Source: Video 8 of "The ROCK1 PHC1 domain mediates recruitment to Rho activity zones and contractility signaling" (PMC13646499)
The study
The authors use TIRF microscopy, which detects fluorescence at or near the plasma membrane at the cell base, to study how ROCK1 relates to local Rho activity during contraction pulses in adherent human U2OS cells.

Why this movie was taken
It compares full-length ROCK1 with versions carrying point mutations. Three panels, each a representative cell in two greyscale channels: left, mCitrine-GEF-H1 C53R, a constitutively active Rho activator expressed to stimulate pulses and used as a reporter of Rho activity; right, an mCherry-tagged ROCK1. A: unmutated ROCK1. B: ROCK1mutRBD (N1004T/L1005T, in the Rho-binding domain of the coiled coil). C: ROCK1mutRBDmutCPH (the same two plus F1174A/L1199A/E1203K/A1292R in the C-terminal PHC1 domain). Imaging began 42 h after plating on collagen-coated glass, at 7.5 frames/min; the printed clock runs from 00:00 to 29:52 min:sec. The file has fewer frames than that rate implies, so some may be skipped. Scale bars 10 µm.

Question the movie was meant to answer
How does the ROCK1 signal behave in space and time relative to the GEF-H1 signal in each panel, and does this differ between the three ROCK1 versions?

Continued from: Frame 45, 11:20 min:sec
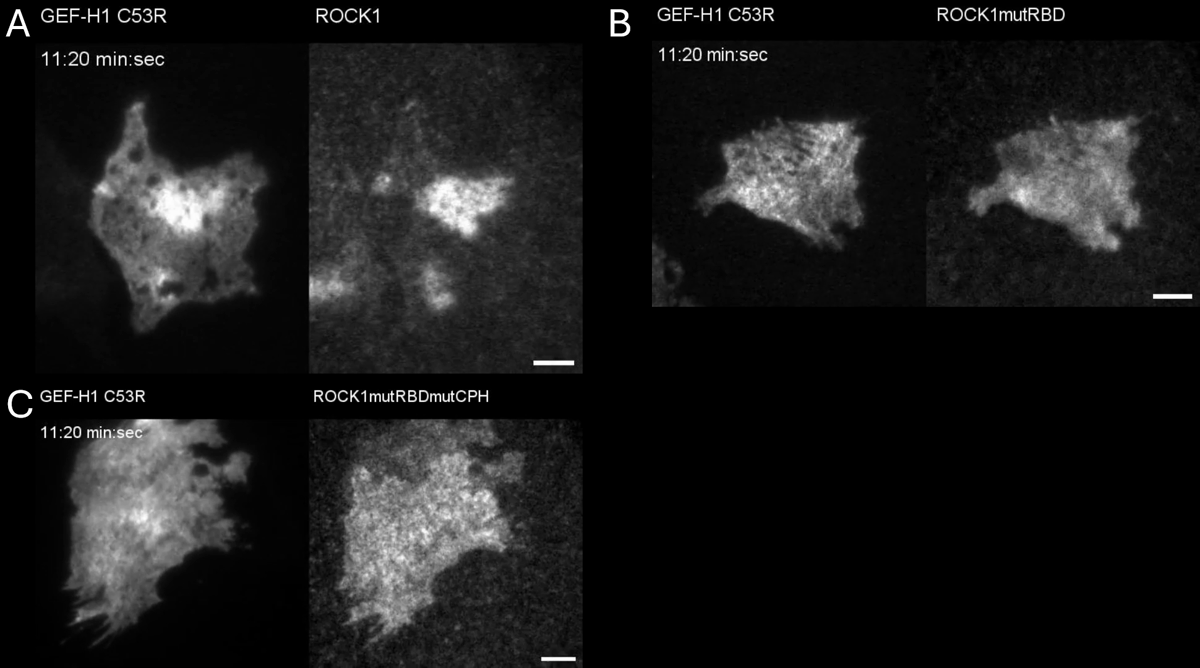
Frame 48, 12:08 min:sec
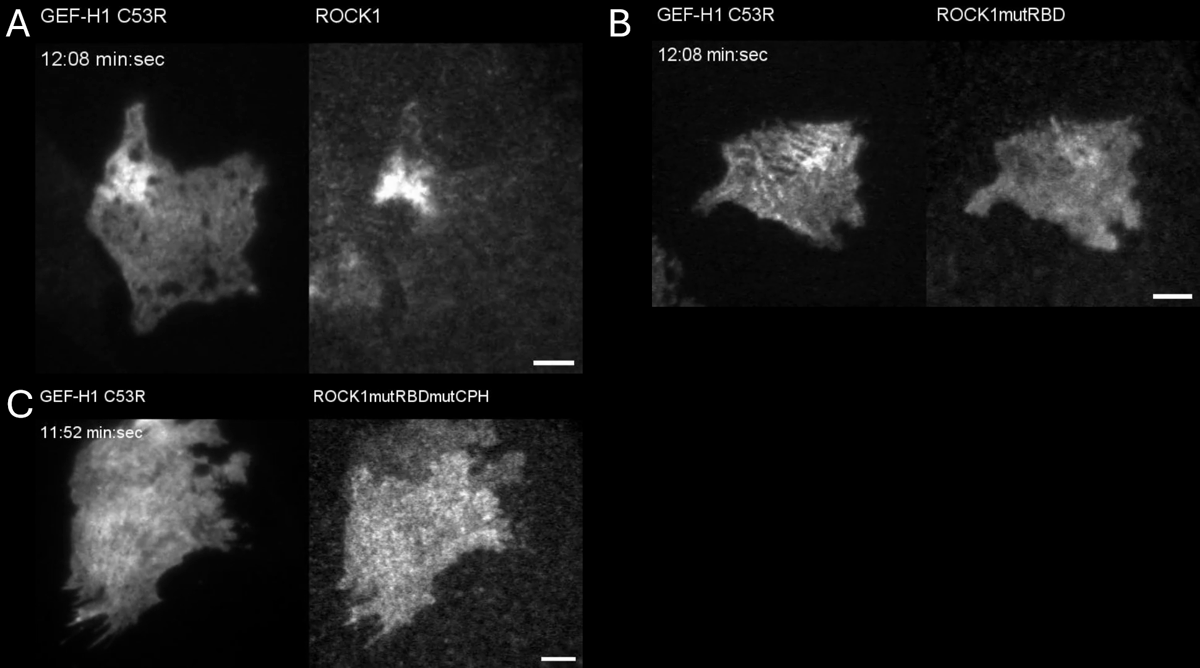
The unmutated cell merges two Rho pulses into one, and ROCK1 is drawn into the shared zone. By 11:36 the incoming wave has nearly reached the growing focus below the protrusion, and by 12:08 GEF-H1 and ROCK1 share one patch at the protrusion's base, with the inner site cleared. This route runs opposite to the one at 08:08, so direction probably depends on which membrane fires first and which is still inhibited. ROCK1 again trails on the wave's far side at 11:36. On the lower-left edge a shrinking ROCK1 spot outlasts GEF-H1 at 11:52 and clears by 12:08.

ROCK1mutRBD disperses from the lower margin and joins a new GEF-H1 pulse near the upper right corner by 11:36. By 12:08 it is fading while GEF-H1 stays bright, again fitting weaker retention, though faint residual binding remains.

The third panel's clock stops at 11:52, so its lack of change to 12:08 says nothing about the double mutant. Up to 11:52 the mutant stays even.

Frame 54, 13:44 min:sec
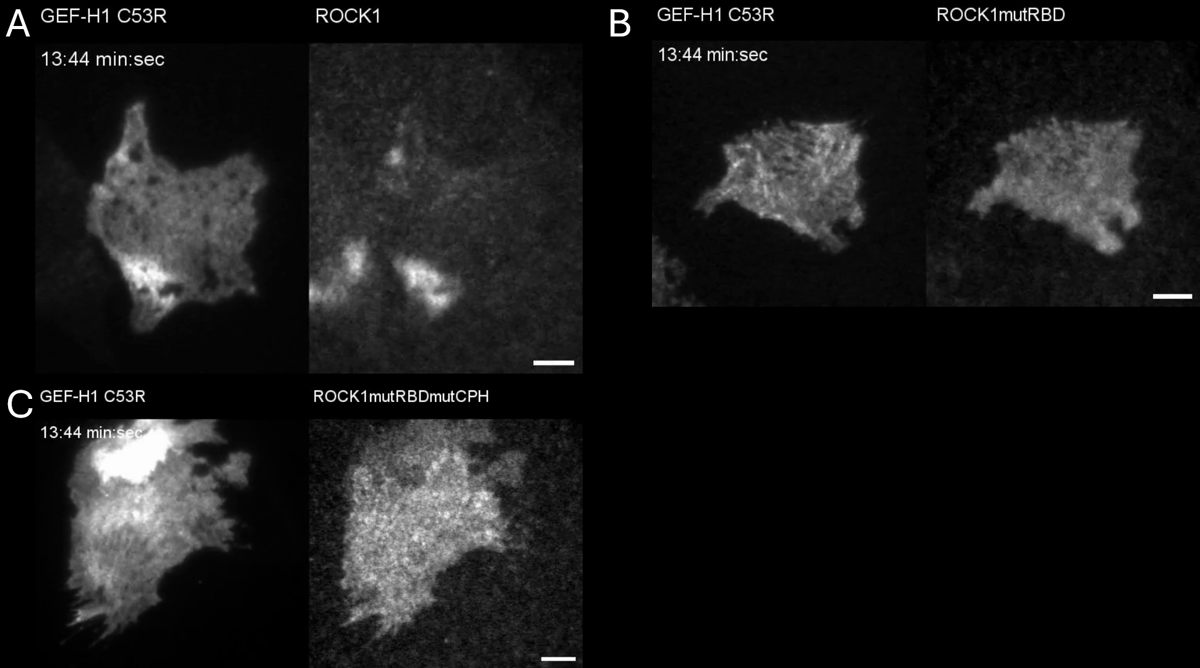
The unmutated cell ends its merged Rho pulse, pauses, and restarts on the lower-left edge, with ROCK1 closely following both steps. At the protrusion base GEF-H1 and ROCK1 shrink together by 12:24, and ROCK1 is almost gone by 12:40 while a small GEF-H1 remnant persists, so late ROCK1 exit is not universal. Both proteins then form a faint focus near the lower corner by 12:56 and spread along the edge by 13:44. This edge last fired about three minutes earlier, suggesting a recurring local recovery time. The neighbour's ROCK1 patch also strengthens.

The ROCK1mutRBD cell is mostly between pulses: the mutant becomes even while GEF-H1 keeps a fibrous pattern, which is probably a persistent, non-pulsing pool.

In the third cell, GEF-H1 pulses on the left of the mutant-rich area around 12:24–12:56, and the double mutant there brightens by about 10%. GEF-H1 also surges beyond the border from 12:24 and stays intense from 12:56, where the mutant's dim signal climbs with it, though its scarcity again limits that test.

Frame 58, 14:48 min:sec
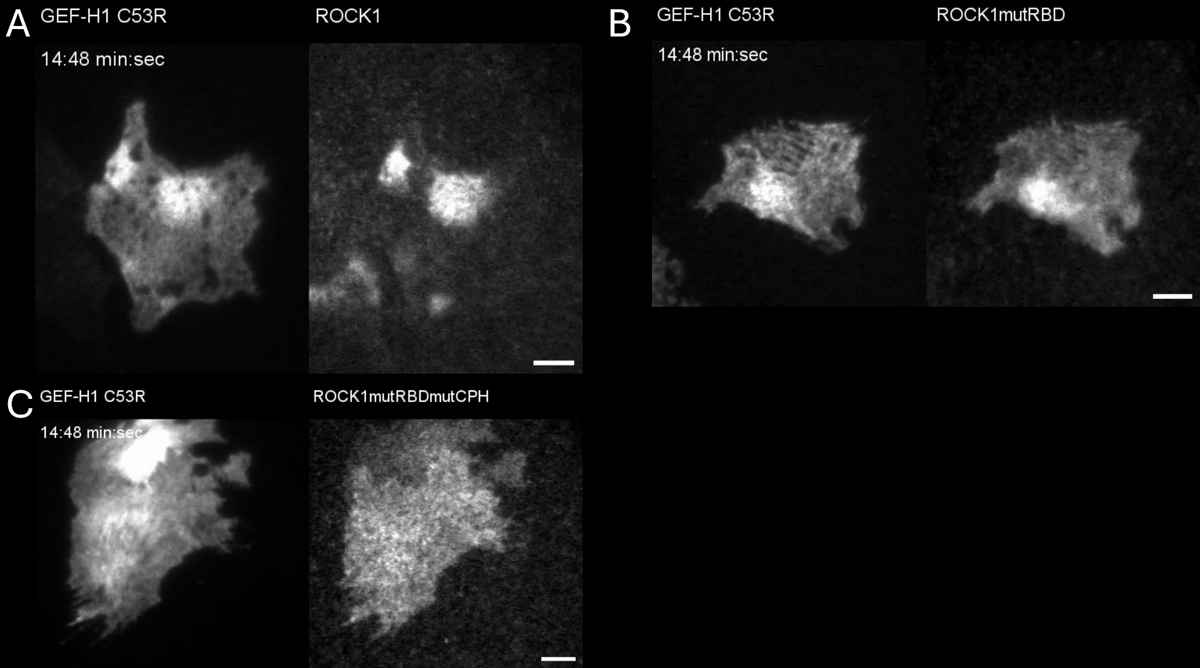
The unmutated cell hands activity from its lower-left edge to its upper half, and ROCK1 changes membrane sites with active Rho. The edge pulse fades from 14:16 and is nearly gone by 14:48, leaving a small ROCK1 focus over a weak GEF-H1 remnant. The inner site then ignites on its own: GEF-H1 and ROCK1 are both faint at 14:32 and fill a rounded patch by 14:48, with no wave arriving as at 03:36. Such speed suggests positive feedback on recovered membrane. Below the protrusion, a ROCK1 focus stays small for about a minute before both proteins expand, perhaps Rho activity held near threshold.

The ROCK1mutRBD cell leaves its pause. The mutant gathers at the lower margin by 14:32 over only modestly raised GEF-H1, and both form a strong patch by 14:48, repeating the possible early recruitment at 08:24.

In the third cell, the intense GEF-H1 zone beyond the border shrinks and the mutant's dim signal there falls. GEF-H1 also rises modestly in the mutant-rich area, and the double mutant gains just under a tenth there, again in step but without a visible patch.

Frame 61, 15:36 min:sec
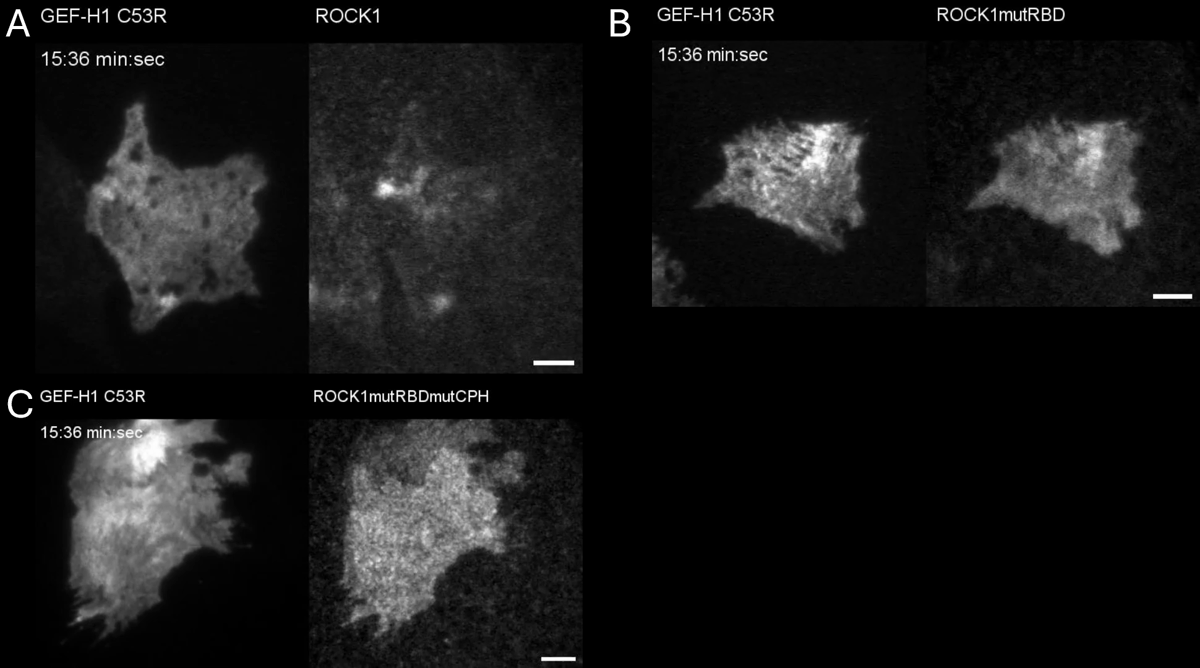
The unmutated cell joins its two upper Rho pulses and then shuts them down together. GEF-H1 and ROCK1 spread toward each other by 15:04 and form a continuous band by 15:12, but by 15:36 GEF-H1 at the inner site is back near background. ROCK1 has mostly left too, remaining as a small focus below the protrusion and a thin trail through the zone where the pulses met. That membrane probably fired last, so late ROCK1 there may mark the last active Rho rather than slow unbinding. Near the lower corner, GEF-H1 strengthens over the ROCK1 focus I treated as a leftover, so it may instead have been an early restart.

ROCK1mutRBD follows its wave from the lower margin across the cell, becoming broader and dimmer by 15:12, then gathers modestly with GEF-H1 near the upper right corner by 15:36.

In the third cell, GEF-H1 falls both beyond the border and inside it, and the double mutant's slight excess fades in both places.

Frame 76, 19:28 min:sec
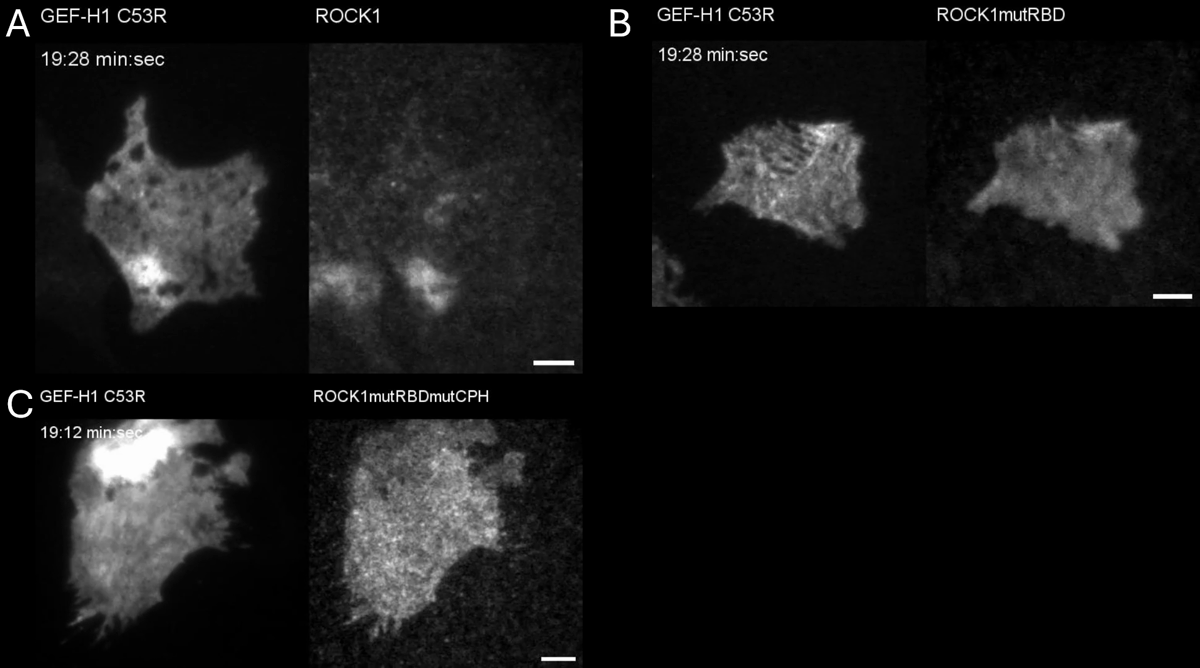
The unmutated cell fires its lower-left edge twice from one persistent focus, and ROCK1 keeps pace with the Rho signal. Both proteins build at the lower corner by 16:00, extend up the edge by 16:48, and shrink to two small foci each by 17:36. Leftover ROCK1 here sits on leftover GEF-H1, favouring residual active Rho over slow unbinding. The corner focus never fully clears and regrows by 18:40, suggesting a nucleation site held near threshold. By 19:28 a faint ROCK1 arc also appears at the inner site without clear GEF-H1, perhaps another early start.

ROCK1mutRBD is even at 16:48, forms a strong patch with GEF-H1 by 17:36, follows it toward the upper right by 18:08, and disperses by 18:40.

In the third cell, a GEF-H1 band rises inside the mutant-rich area at 17:36, and the double mutant there gains only about 8%. As the very intense pulse builds beyond the border by 18:40, the mutant's dim signal rises by about 40% under it and the border blurs. Weak recruitment fits both zones, but leakage from such bright GEF-H1 could add to the second.

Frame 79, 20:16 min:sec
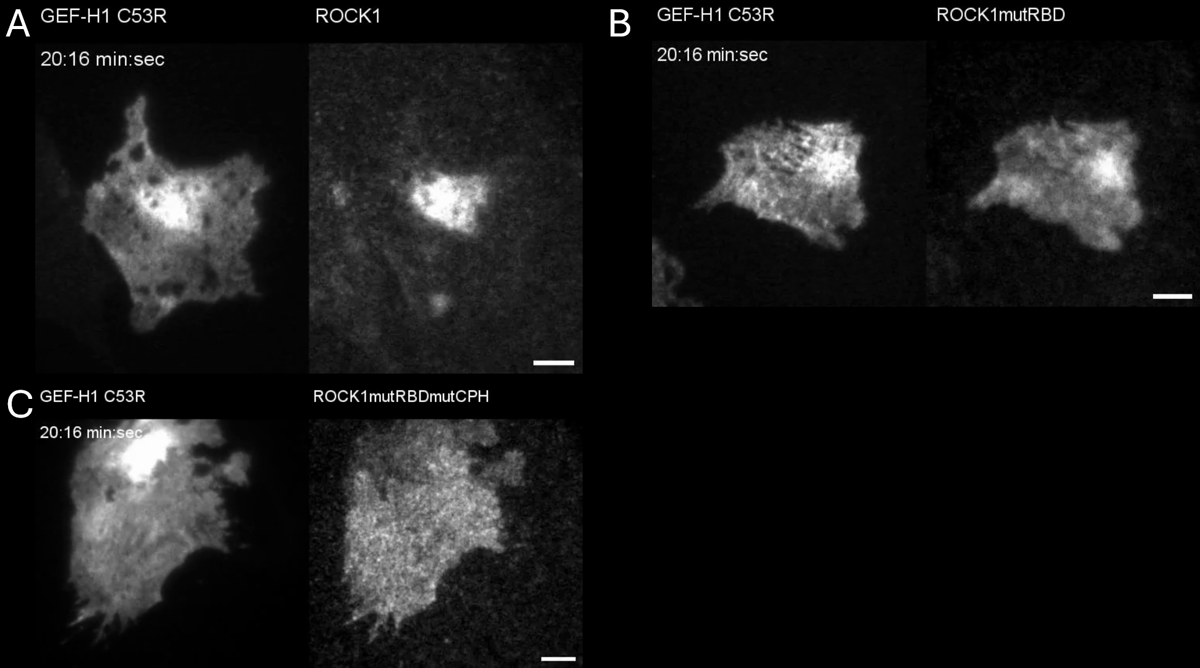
The unmutated cell moves its Rho activity from the lower-left edge to the inner site, and ROCK1 gives the first sign of the new pulse. The faint ROCK1 arc at 19:28 was indeed an early start: it condenses into a bright focus by 19:44 over only weakly raised GEF-H1, both fill a patch by 20:00, and both spread inward by 20:16. ROCK1 may sense low active Rho before feedback gathers much GEF-H1, although GEF-H1's brighter background could hide its own start. The edge pulse collapses meanwhile, leaving a small ROCK1 focus over a weak GEF-H1 remnant at the corner. The neighbour's ROCK1 patch fades too.

ROCK1mutRBD intensifies with GEF-H1 just below the upper right corner, from slight enrichment to a strong patch by 20:16.

In the third cell, the intense GEF-H1 zone shrinks, the double mutant's dim signal beyond the border falls with it, and the border sharpens again. A border that blurs and sharpens with GEF-H1 points to weak recruitment or leakage rather than edge movement.

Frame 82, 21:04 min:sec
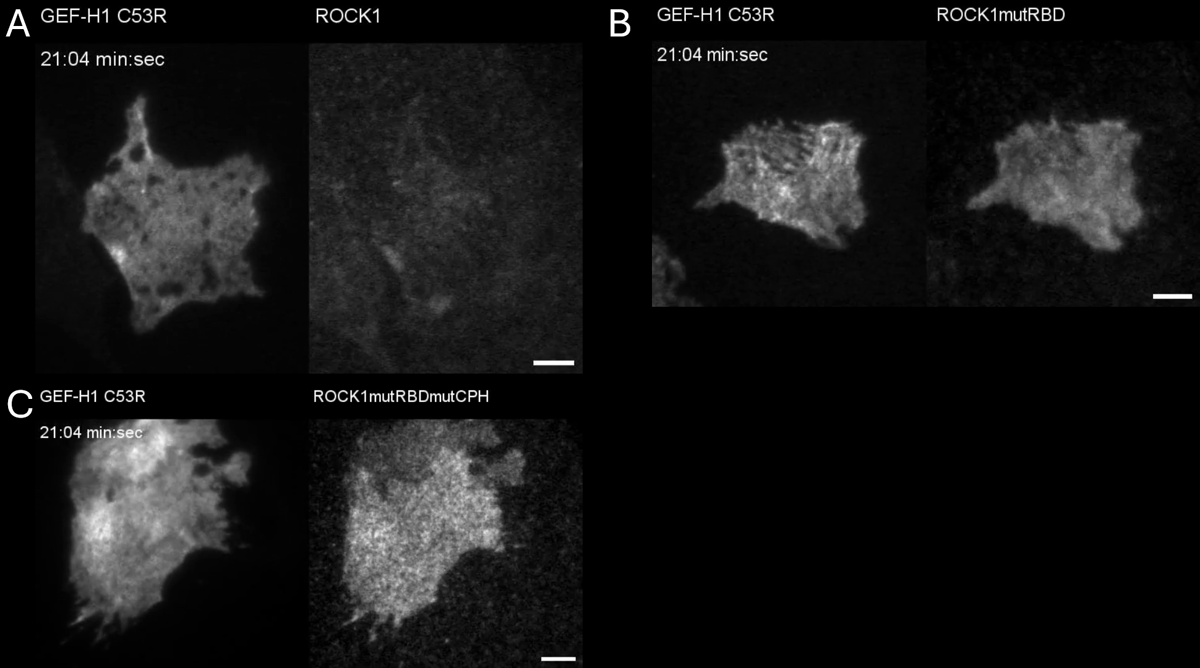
The unmutated cell shuts its inner Rho pulse down abruptly and restarts on the concave lower-left edge. GEF-H1 and ROCK1 still overlap there at 20:32. By 20:48 GEF-H1 is weak while ROCK1 remains a shrinking bright patch, and by 21:04 both are near background. ROCK1 again leaves last, but it clears within about 16 s, so any slow unbinding must be brief; residual active Rho may hold it until then. The new edge pulse starts partway along the edge rather than at the lower-corner focus, which dims, so that focus is not the edge's only starting point. GEF-H1 is already well raised there at 21:04 while ROCK1 is just a faint streak, so ROCK1 does not always lead.

ROCK1mutRBD disperses from its upper right patch by 20:48, slightly ahead of GEF-H1.

In the third cell, the pulse beyond the border fades and GEF-H1 builds along the left side, inside the mutant-rich area. The double mutant there rises by well under a tenth, so again it follows the pulse only faintly.

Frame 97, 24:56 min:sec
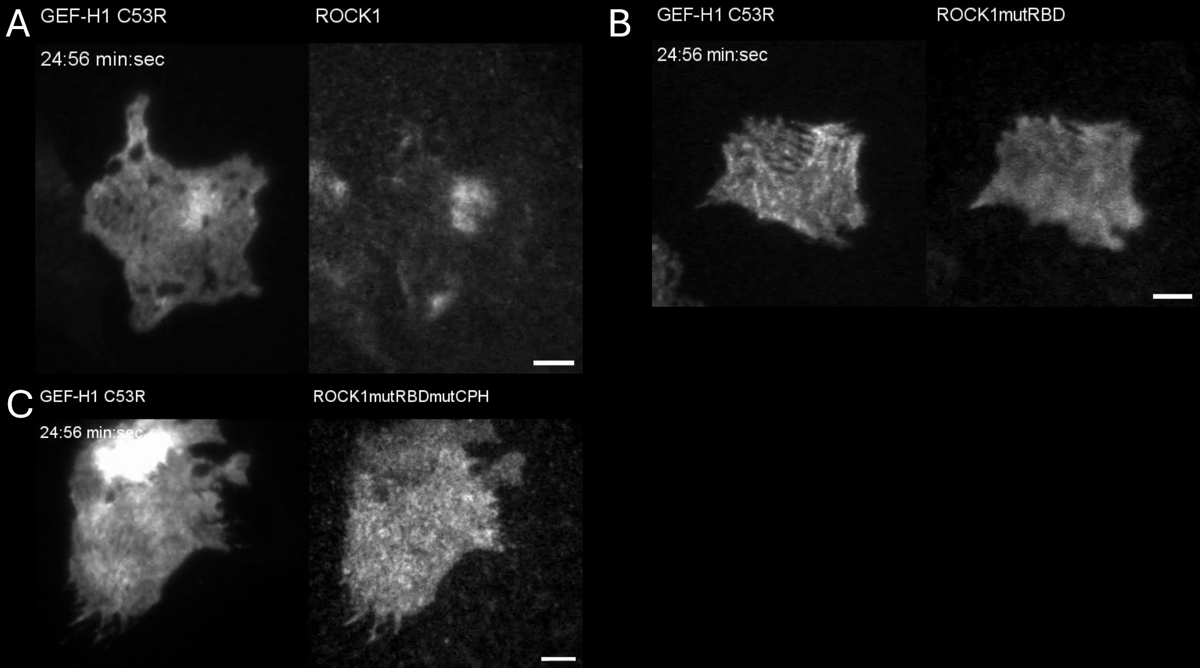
The unmutated cell restarts after a quiet spell, and ROCK1 follows both new Rho pulses. The edge pulse at 21:04 stays small, with ROCK1 peaking near 21:36 about 16 s after GEF-H1, and is nearly gone by 21:52. It probably aborted: the edge fires strongly again from 22:56, little more than three and a half minutes after its previous full pulse, as if the small one had left little inhibition behind. GEF-H1 and ROCK1 then spread together to the lower corner by 23:36. Meanwhile a second pulse grows below the protrusion and fills the inner site by 24:24. ROCK1 lingers near the protrusion and at the corner as GEF-H1 fades there, but at the inner site the two dim together by 24:56. The neighbour's ROCK1 also pulses, with its own timing.

ROCK1mutRBD gathers with GEF-H1 in the upper right by 22:56, follows it toward the cell's centre by 23:36, and largely disperses by 24:24.

In the third cell, a very intense pulse beyond the border again raises the double mutant's dim signal and blurs the border. GEF-H1 also rises inside the mutant-rich area around 24:08, with the mutant up by about 5%.

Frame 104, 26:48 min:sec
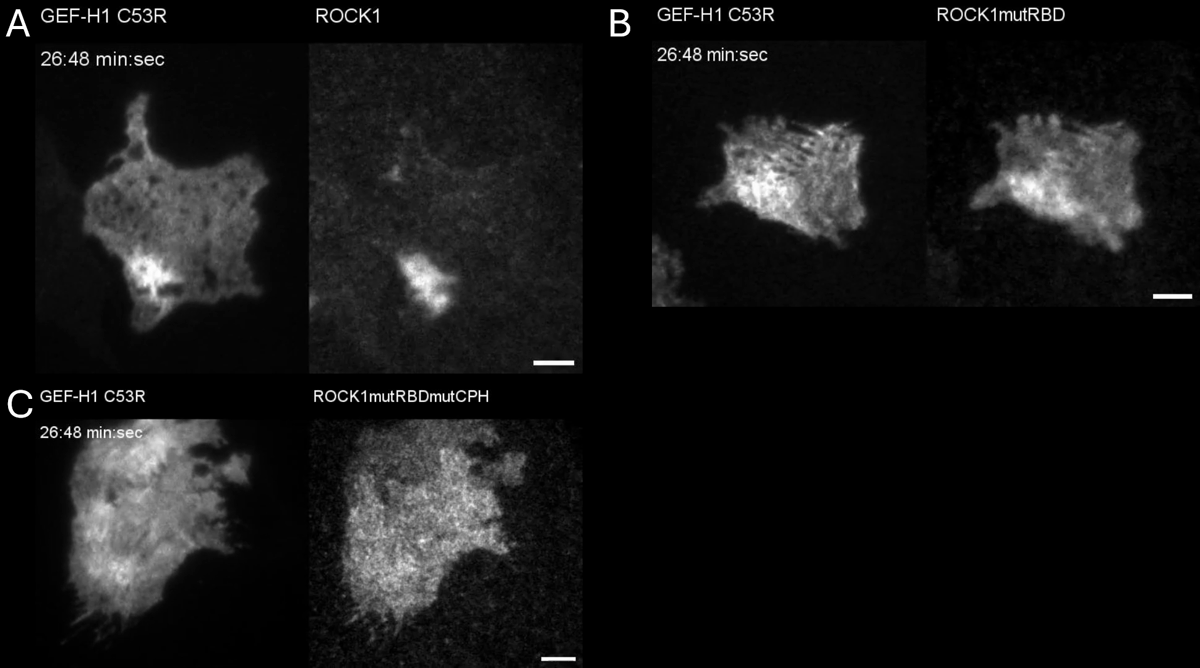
The unmutated cell moves its Rho activity from the inner site to the lower-left edge, and ROCK1 follows each step. The inner GEF-H1 and ROCK1 patches shrink together through 25:28, leave at most a small ROCK1 spot at 25:44, and are gone by 26:00, so this pulse ends without a clear late ROCK1 exit. Both proteins then gather briefly at the protrusion's base and fade by 26:48 without spreading, probably an aborted start. At the lower corner, ROCK1 nearly clears before both proteins reappear by 26:16 and fill a strong patch by 26:32, so restarting there does not need the persistent focus I proposed. The neighbour's ROCK1 patch shifts downward and fades independently.

The ROCK1mutRBD cell is quiet until about 26:16. The mutant then joins GEF-H1 in a lower-left patch by 26:32 and spreads with it along the lower margin.

In the third cell, the double mutant's dim signal beyond the border falls and the border sharpens as the intense pulse dies, as weak recruitment or leakage would predict. GEF-H1 then rises inside the mutant-rich area, and the mutant gains by less than a tenth there.

